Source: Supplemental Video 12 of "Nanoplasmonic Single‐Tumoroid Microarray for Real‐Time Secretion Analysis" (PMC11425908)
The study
The authors build a chip that holds single colorectal cancer tumoroids in microwells on a gold nanohole sensor, and record VEGF-A secretion and bright-field images together, without labels.

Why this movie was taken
It is one of twelve covering four tumoroid types under three conditions. By its caption number it shows a tumoroid grown from cells of patient NS, pre-treated for 1 h with actinomycin D (a transcription inhibitor, 1 µg/mL), then kept in hypoxia (1% oxygen); the file number does not clearly match the caption number, so this is not fully certain. Grey-scale transmitted light, 10× objective, no fluorescent marker. The view is cropped to one unit: a central tumoroid well, with a smaller detection well on each side, joined by channels of micropillars. The lighter vertical strip over the left detection well is probably the marked spectrometer slit. One image about every 10 min; printed clock 0 to 20.54 h. Scale bar 100 µm.

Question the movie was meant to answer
How do the tumoroid's size, shape and position in its well behave over about 20 h in this condition?

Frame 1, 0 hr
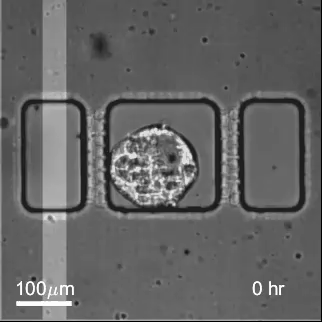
The system is a single colorectal cancer tumoroid, a ball of patient-derived epithelial tumour cells held together by cell-cell junctions, often in such cultures around one or more lumens. In 1% oxygen, tumour cells normally stabilise HIF-1α, which switches on VEGFA transcription; the secreted VEGF-A would diffuse between the micropillars to the sensor in the flanking wells. Actinomycin D, if this is the treated sample as its caption indicates, binds DNA and blocks RNA polymerase, so the cells should largely lose that transcriptional response and fail to replace short-lived transcripts, including those for survival proteins such as MCL-1; in U-937 cells under the drug, MCL-1 mRNA halves in about 135 min (PMC3142809). Secretion need not stop at once, because in other cells hypoxia also stabilises existing VEGF mRNA (PMC6172842). The movie therefore asks whether the tissue keeps its structure while living on existing mRNA and protein.

At the start the tumoroid is a compact, cohesive body about 155 µm across, resting against two walls of its roughly 200 µm well. Its continuous, sharp outline suggests that the outer cells still form an intact boundary, with almost no shed cells in the medium. Inside, refractile seams divide darker compartments, probably cell clusters or small lumens, and a smoother grey region near one edge may be a larger lumen holding a dark clump of debris. Transmitted light cannot show viability or secretion, so this is the structural baseline.

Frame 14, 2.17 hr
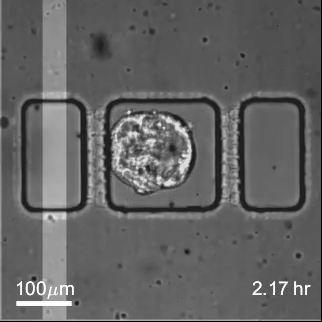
The tumoroid turns and shifts as one cohesive body, so its cell-cell junctions are still transmitting force. Its centre barely moves for the first 40 minutes. Surface bumps and the refractile cells at its base then travel clockwise, by roughly 40° in all, and this turn is essentially complete by about 1.2 h. The body lifts some 10 µm, drops back onto the lower wall at 1.34 h, and only then leaves it, rising without further clockwise turning to sit almost 30 µm up, still against the side wall; 11 µm of that comes in the last 10 minutes. The smooth region and its dark clump follow the turn, though the clump turns less, so the body may also be tilting. This fits a lumen inside the tissue.

In other systems, such as chick intestinal organoids, many organoids rotate in their gel (PMC6514079); actomyosin-driven crawling of outer cells could do this here, and existing proteins could power it despite blocked transcription. Weak medium flow or loss of adhesion could also explain the motion. Turning and rising come at different times, so this is not one simple roll along the side wall.

Size stays near 150 µm. The few small bumps persist for an hour or more, so they are probably extruded cells or fragments rather than short-lived blebs. The changed internal pattern probably reflects new planes coming into focus.

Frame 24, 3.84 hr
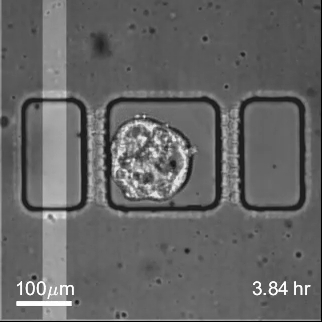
The tumoroid now rolls against the side wall of its well, first one way and then back, and stays a single cohesive body. It drifts slowly down until about 2.7 h. By 3 h it has moved some 20 µm up toward the upper wall while its surface bumps turn roughly 25° counterclockwise. It then reverses, passing at 3.34 h through nearly its 2.17 h position and orientation, and ends lower and about 20° further clockwise.

Travel and turning are coupled as expected for rolling with wall contact, so the earlier argument against rolling probably does not hold for this interval. The quick reversal makes steady collective crawling less likely. A pulse of flow or a disturbance followed by settling fits better, though changing adhesion or contractility could contribute.

The dark clump now turns with the surface, supporting its place inside the tissue. Diameter, near 150 µm, barely changes; the persistent bumps hint at slight local shedding, but there is no sign of breakup.

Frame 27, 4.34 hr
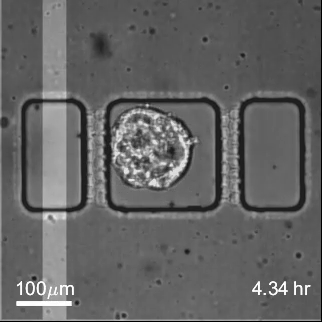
The tumoroid rocks against its side wall again: it turns clockwise, pauses, then rolls back within a single 10-minute step. Up to 4.01 h its surface bumps advance clockwise by roughly 10-15° while its centre barely moves, so the body slips against the wall here and not all of its turning is simple rolling. Little more happens by 4.17 h. By 4.34 h it has risen about 20 µm and turned counterclockwise by roughly 15°, close to what rolling along the wall without slipping would give. It ends near its 3.84 h orientation, only higher in the well.

The repeated reversals, with a slow and a fast phase, still suggest intermittent flow or disturbance. Adhesions that hold and then release, or uneven contractility, remain possible; the frames cannot separate these.

The dark clump and smooth region travel with the surface and return to view together, supporting one cohesive tissue around a probable lumen. Diameter stays near 150 µm and the projecting cell cluster or fragment remains attached, so there is no visible breakup.

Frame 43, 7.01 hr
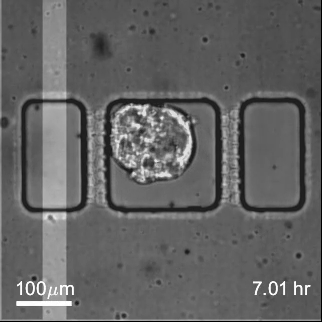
The tumoroid settles into the corner of its well, and its large rocking motions give way to slow, local changes in shape. By 4.84 h it has moved up to the upper wall while its projecting cluster and basal refractile patch turned counterclockwise by 15-20°. From then until 6.51 h it shifts little and its orientation holds; contact with two walls probably restrains it, whether or not cells have adhered.

A blunt corner, exposed at the base by the turn, rounds into a knob by about 6 h and has a sharper notch beside it by 7.01 h. Cells there may be loosening or beginning extrusion, but local contractility or lumen pressure could also push a cluster outward. It stays attached, so this is not shedding.

The smooth region looks broader at 7.01 h and its dark clump fainter, after another small upward shift. A lumen may be enlarging, but tilt or focus could explain this. Overall diameter remains near 150 µm, with no clear swelling or collapse.

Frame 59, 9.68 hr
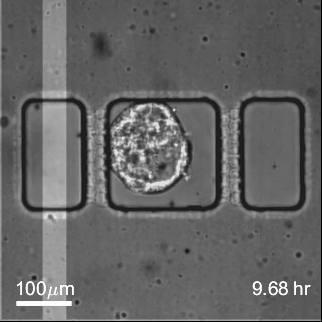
The tumoroid turns clockwise in its corner as one body, so cell-cell junctions still hold it together under wall contact. It is nearly still until 7.51 h, then shifts about 15 µm down and turns some 25° by 7.85 h. It pauses around 8.35-8.85 h and then resumes, adding to about 70° overall. The first step exceeds what rolling along the side wall would give, and later turning brings little travel, so the tissue slips against the wall. Turning in one direction keeps cell-driven rotation possible, but the stops and starts also suit intermittent flow.

The longer axis is now near vertical (about 163 × 142 µm), which the turn alone could largely explain; the straighter flank may add slight remodelling or tilt. The basal knob no longer protrudes by 7.85 h, probably carried toward the wall or absorbed, with no freed cluster visible.

The dark clump follows the surface and is distinct again, so its earlier fading was more likely tilt or focus than lumen enlargement. A few surface cells or fragments remain attached, without general breakup.

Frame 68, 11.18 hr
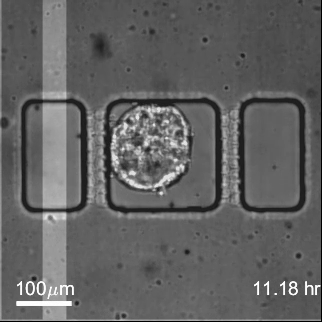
The tumoroid turns clockwise again as one body, so its cell-cell junctions still hold the bulk of the surface together. It is nearly still until 10.18 h, then turns about 20° in 10 minutes and a further 10° by 10.68 h, before rocking back some 20° by 10.85 h and recovering over the next 20 minutes. The projecting cluster and smaller surface bumps move together by about 35-40°, while the centre barely travels, so the tissue again slips against the walls. The sudden step and quick reversal still suit flow or the release of a wall contact better than steady cell crawling.

During that step the tissue probably sheds a little material. A small patch is left on the side wall near the upper corner by 10.5 h, where the corner was clear at 10.18 h, and it stays put while the tumoroid rocks. A small body also begins to show beside the upper wall. They are perhaps a few loosened outer cells or fragments stuck to the walls.

The dark clump turns only about 10-20° and stays in the lower part of the tumoroid. It is perhaps loose debris in a fluid-filled lumen, though tilt could also explain the lag; the earlier idea that it moves fixed to the surface is now weaker.

The outline is somewhat rounder, about 156 × 144 µm, and flatter along the upper wall, probably from turning and contact. The tissue shows no clear growth or collapse, so blocked transcription, if present, has not visibly broken its overall cohesion by 11 h.

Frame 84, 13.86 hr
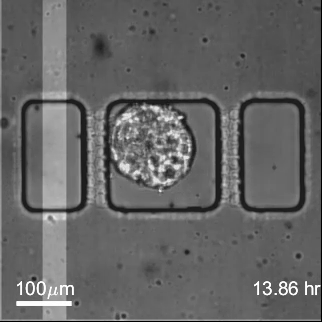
The tumoroid makes its largest net turn so far, about 90° clockwise, as one cohesive body. Surface bumps advance about 45° by 11.69 h and then pause while the body slides off the side wall with almost no rotation, 11 µm by 12.02 h and about 20 µm by 12.36 h. In the next 10 minutes it returns the whole way and turns some 20° clockwise, close to rolling back along the upper wall. It turns another 20° by 12.85 h, rocks back about 20° by 13.5 h, and resumes. The free slide shows that the body is not firmly anchored. The clockwise bias leaves cell-driven rotation possible, but the pauses and reversals still suit flow or slipping contacts.

As the tissue stands off the side wall, the patch near the upper corner, a round body on the upper wall and a speck lower on the side wall are plainly separate from it and do not follow. Slight shedding has therefore occurred, without breakup.

The cluster that projected from the base is carried to the side wall; the bump now at the base is a different one, brought round from the free flank. The smooth region turns along too, which weakens the loose-debris idea, though its dark clump fades. A round dark compartment near the rim becomes prominent by 13.35 h, perhaps a small lumen or dying cells, but tilt could bring it into focus. A newly exposed notch suggests slight surface loosening. Size stays near 150 µm.

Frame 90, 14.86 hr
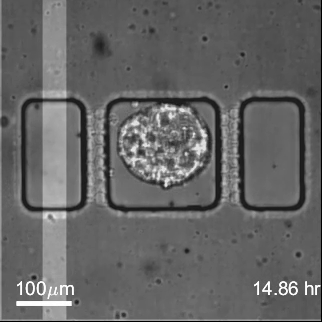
The tumoroid breaks into its fastest tumbling so far, and its cells still hold together as one body. The notch bump and smooth region turn clockwise by about 50-60° by 14.02 h, slow down, then swing on to roughly 200° by 14.69 h. In the last 10 minutes they turn back by some 70° as the body moves about 20 µm away from the side wall. The direction of this reversal fits rolling along the upper wall, but the turn is too large for so little travel without slipping.

The surface moves at up to about 10 µm/min, far faster than typical epithelial crawling; migrating chick gut organoids, for example, cover 10-20 µm/h (PMC6514079). Flow or disturbance of a poorly anchored body is now the likelier driver.

A few small round cells or fragments stay beside the walls as the tumoroid leaves. They lie where the patch, round body and speck were already visible around 12 h, so they are older shed material uncovered again rather than a product of this tumble. The outline reaches about 166 × 151 µm; tilt, slight loosening or swelling could explain this, and there is no general breakup.

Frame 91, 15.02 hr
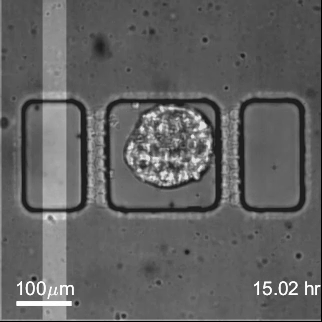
The tumoroid keeps rolling counterclockwise, now at about half the pace of the previous step, and its cells still move as one body. The small basal bump swings to the lower flank on the side it is moving toward, while the refractile patch on that flank climbs. Both turn about 35-40°, and a dark compartment on the opposite flank follows. The centre travels only about 11 µm across the well, bringing the tissue close to the far side wall. The direction fits rolling along the upper wall, but with much slip, since that travel alone would give under 10°. The surface still moves at about 5 µm/min, so a passively disturbed, poorly anchored body remains likelier than collective crawling.

The particles left near the walls stay in place, probably stuck there, so they are no longer part of the tissue. A straight, slightly indented flank now faces the vacated space. It was probably turned away from the upper wall, perhaps flattened by contact, though local cell loosening is possible. Size is about 163 × 151 µm, so the tissue shows no clear swelling or breakup.

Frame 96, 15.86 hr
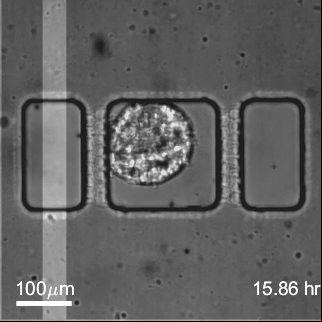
The tumoroid slides back along the upper wall to the side wall it left at 14.86 h, and its cells still move as one body. It shifts only about 6 µm by 15.19 h, then roughly 20 µm in the next 10 minutes, and rests near the corner from 15.53 h. Its internal refractile seam stays almost level during the fast slide, whereas rolling would have turned it clockwise. Only near the side wall does it turn, about 35° counterclockwise by 15.69 h before recovering roughly half. Travel without rotation argues against surface crawling as the driver; flow or disturbance of a weakly attached body remains likelier.

The blunt leading flank and its indented neighbour become rounder, leaving the body about 150 µm across. Wall contact, tilt or tissue recoil could explain this, so the earlier elongation was probably not lasting swelling. A dark pocket beneath the seam becomes clearer, perhaps a small lumen or debris brought into focus. Small tags cling to the free flank, but the vacated space holds no newly shed cells.

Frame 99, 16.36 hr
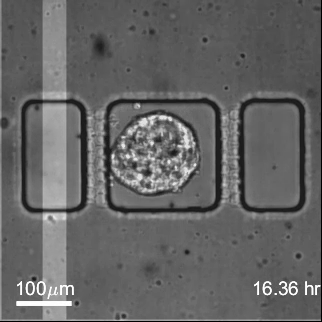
The tumoroid leaves the upper wall and travels down the side wall of its well, and its cells still move as one body. It shifts only about 3 µm by 16.03 h, then about 8 and 11 µm in the next two 10-minute steps. It hardly turns until 16.19 h, after which the surface tags and the refractile rim swing clockwise together by about 30°. This direction fits rolling on the side wall, but such a short step would give less than 10°, so the tissue mostly slips. Slide followed by spin again suits flow or disturbance of a weakly held body.

The tissue tapers toward the side wall, with a straight flank above, at about 159 × 152 µm. Tilt, a residual contact or local deformation could explain this. The refractile seam gives way to rounded dark compartments, probably a new plane in view.

The cell-sized round body on the upper wall and the debris by the corner were already stuck there by about 12 h, so the tissue has simply moved away from them and no fresh shedding is visible.

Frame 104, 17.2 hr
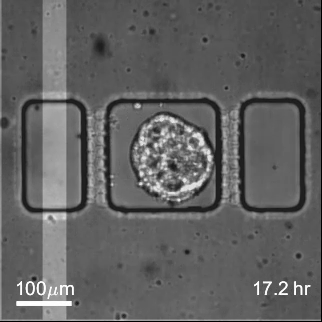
The tumoroid crosses its well to the opposite side wall, again as one cohesive body, so it has no lasting anchorage. It first rises about 15 µm to the upper wall by 16.7 h while its surface bumps turn roughly 70° clockwise, opposite to rolling up the side wall. It rocks back some 35° by 16.87 h, turns clockwise again by about the same amount as it starts across, then travels about 25 µm in the last 10 minutes with little rotation. Such a jump across open space is hard to explain by crawling, so flow or disturbance remains likelier.

The refractile rim and dark clump both end about 80-90° clockwise, which supports the clump being held within the tissue. The long axis and straight flank seem to turn with them (now about 165 × 150 µm), so the taper at 16.36 h was probably a feature of the tissue, not just wall contact.

From about 17 h a pale band a few micrometres thick lies outside the refractile rim on the lower flank, perhaps outer cells loosening, though tilt could expose a part of the surface that was out of view. Rounded dark compartments near the rim may be small lumens. Most material left by the walls was already there; one tiny new speck on the upper wall may be shed debris, but there is no breakup.

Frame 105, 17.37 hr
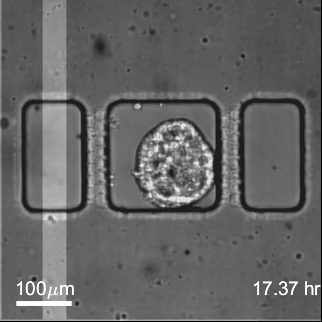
The tumoroid drops into the lower corner of its well beside the wall it has just reached, turning clockwise as one cohesive body. Its centre travels about 15 µm, mostly downward, while the attached surface tag, refractile rim and round dark compartment near the side wall all turn about 25°. Rolling down that side wall would turn it the other way, and its small approach along the lower wall would account for only a few degrees. The tissue therefore slips, at about 3 µm/min at its surface, which still suits passive disturbance of a weakly held body better than collective crawling.

The dark clump turns by the same amount, further supporting its place within the tissue. The straight flank also turns, so it is probably a real facet of the tumoroid rather than an imprint of the walls. Size is about 161 × 143 µm, and the debris on the walls stays put, with no visible new shedding or breakup.

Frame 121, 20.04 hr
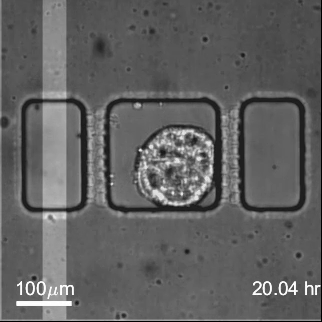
The tumoroid turns about 35-40° clockwise as one cohesive body, then holds almost still for the longest period so far. The turn is over by 17.87 h: the surface tag, refractile rim and dark compartments move together, and the straight flank comes to lie along the side wall. That flank was visible before it met this wall, which supports its being a real facet of the tissue. Flat contact there plus the lower wall probably stabilises the body. New adhesion, weaker disturbance or fading cell contractility could also explain the rest, which by itself does not indicate cell death.

From 17.87 to 20.04 h the outline and surface tag barely shift, but the dark clump blurs and a refractile seam sharpens beside it. Slight tilt or focus change is likely, though local internal rearrangement is possible. A pale, thin layer outside the bright rim persists on the free lower flank, perhaps loosely attached cells. The shorter height, about 146 µm, mostly reflects the turned long axis; there is no clear shrinkage, new shedding or breakup.

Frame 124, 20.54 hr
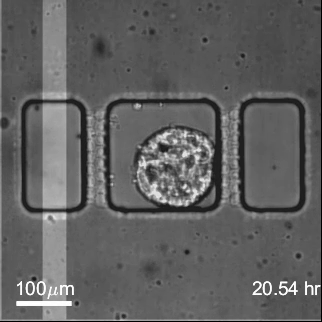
The tumoroid ends the recording in its corner, still one cohesive body, but its interior changes while its outline barely moves. The two tags on its free flank shift less than about 4 µm, so there is little in-plane turning. Several dark compartments beneath that flank move up by about 7-12 µm, and the central one, clear at 20.2 h, fades. A refractile-rimmed round compartment becomes distinct beside the side wall by 20.54 h, and a small bump appears on the upper surface from 20.37 h.

The tissue has probably tilted about an axis running toward the side wall, which would leave the tags nearly in place while exposing new planes. Focus, or cell and lumen rearrangement inside, could contribute. The flank at the side wall looks less straight, so flat contact there may not hold the body firmly.

The tumoroid stays about 147 × 144 µm, without growth, collapse or breakup over 20 h. If transcription was blocked, existing proteins were enough to maintain cohesion, but viability and secretion remain unknown.

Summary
The system is one colorectal cancer tumoroid, probably held together by cell-cell junctions around lumens. Hypoxia normally drives HIF-1α-dependent VEGF-A production. If the caption is right, actinomycin D blocked new transcription, leaving the cells to rely on existing mRNA and protein; in other cells hypoxia also stabilises existing VEGF mRNA (PMC6172842), so secretion need not stop at once.

Over 20.54 h the tissue stayed one cohesive body while wandering in its well. It rocked and rolled along one side wall until about 4.3 h, then rested in the upper corner until 7.5 h. From there it turned in bursts, mostly clockwise, with a brief slide off the side wall and back at 12.0-12.5 h and the fastest tumbling near 14-14.86 h. It slid back to the side wall by 15.53 h, crossed the well by 17.2 h and dropped into the opposite lower corner by 17.37 h. After 17.87 h it barely moved, apart from a probable tilt near the end.

The bursts, reversals and slides suggest that flow or disturbance moved a weakly attached body, though cell-driven rotation cannot be excluded. The set-up scans units with an automated stage (companion Movie S13), one possible disturbance. Shedding was slight but real: a small patch was left on the side wall at about 10.4-10.5 h, with a round body on the upper wall plain by 12 h, and both stayed there. Viability, transcription and secretion were not visible.

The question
The movie answers this partly. Size shows no lasting growth: mean outline diameter, inside the dark edge, is about 145 µm at 0 h, 150-153 µm from about 8 to 14 h, and 142-143 µm after 17 h. Much of the change comes in steps with turns, so tilt of a non-spherical body explains much of it, and small volume changes remain open. Shape goes from angular (0 h) through a knobbed base (7.01 h) to nearly round (20.54 h), without breakup. Position is answered clearly: the tissue moves from the wall beside one detection well (0, 7.01, 16.36 h) to the wall beside the other (20.54 h), so its distance to each sensor changes.

The companion hypoxic NS tumoroid without actinomycin D (Movie S11) also wanders, but grows from about 131 to 154 µm and turns little, never more than about 15° in 10 minutes. An HCT116 tumoroid with drug and hypoxia (Movie S3) loses its smooth outline into loose, granular cells from about 13 h, whereas this one does not. These fit a halt of growth under the drug and a sample-dependent loss of cohesion, but with one tumoroid per condition they do not establish cause.

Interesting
1. The tumoroid turns mainly clockwise from about 7.5 to 14.7 h, roughly a full turn or more, while the untreated one hardly turns. This could reflect weak actomyosin-driven rotation, or weaker wall adhesion and a rounder body that passive disturbance spins more easily. Confidence is low, because the pauses and fast reversals suit flow. Tracer beads, a fixed tumoroid and blebbistatin would separate these.

2. The tissue loses its angular corner and ends rounder, with a pale layer outside its refractile rim on one flank from about 17 h. Junctional tension may be compacting the core while some outer cells loosen. The rounder outline is fairly certain; remodelling is uncertain because tilt mimics it. Three-dimensional imaging with a membrane dye, with and without myosin inhibition, would test it.

3. The interior changes from refractile seams and one smooth region to many rounded dark compartments, with a refractile-rimmed one distinct at 20.54 h. These could be small lumens, vacuoles or dying cells beneath an intact surface. Confidence is low, since new planes come into focus. Z-stacks with ZO-1 and F-actin would reveal lumens; cleaved caspase-3 and a live/dead dye would reveal death.

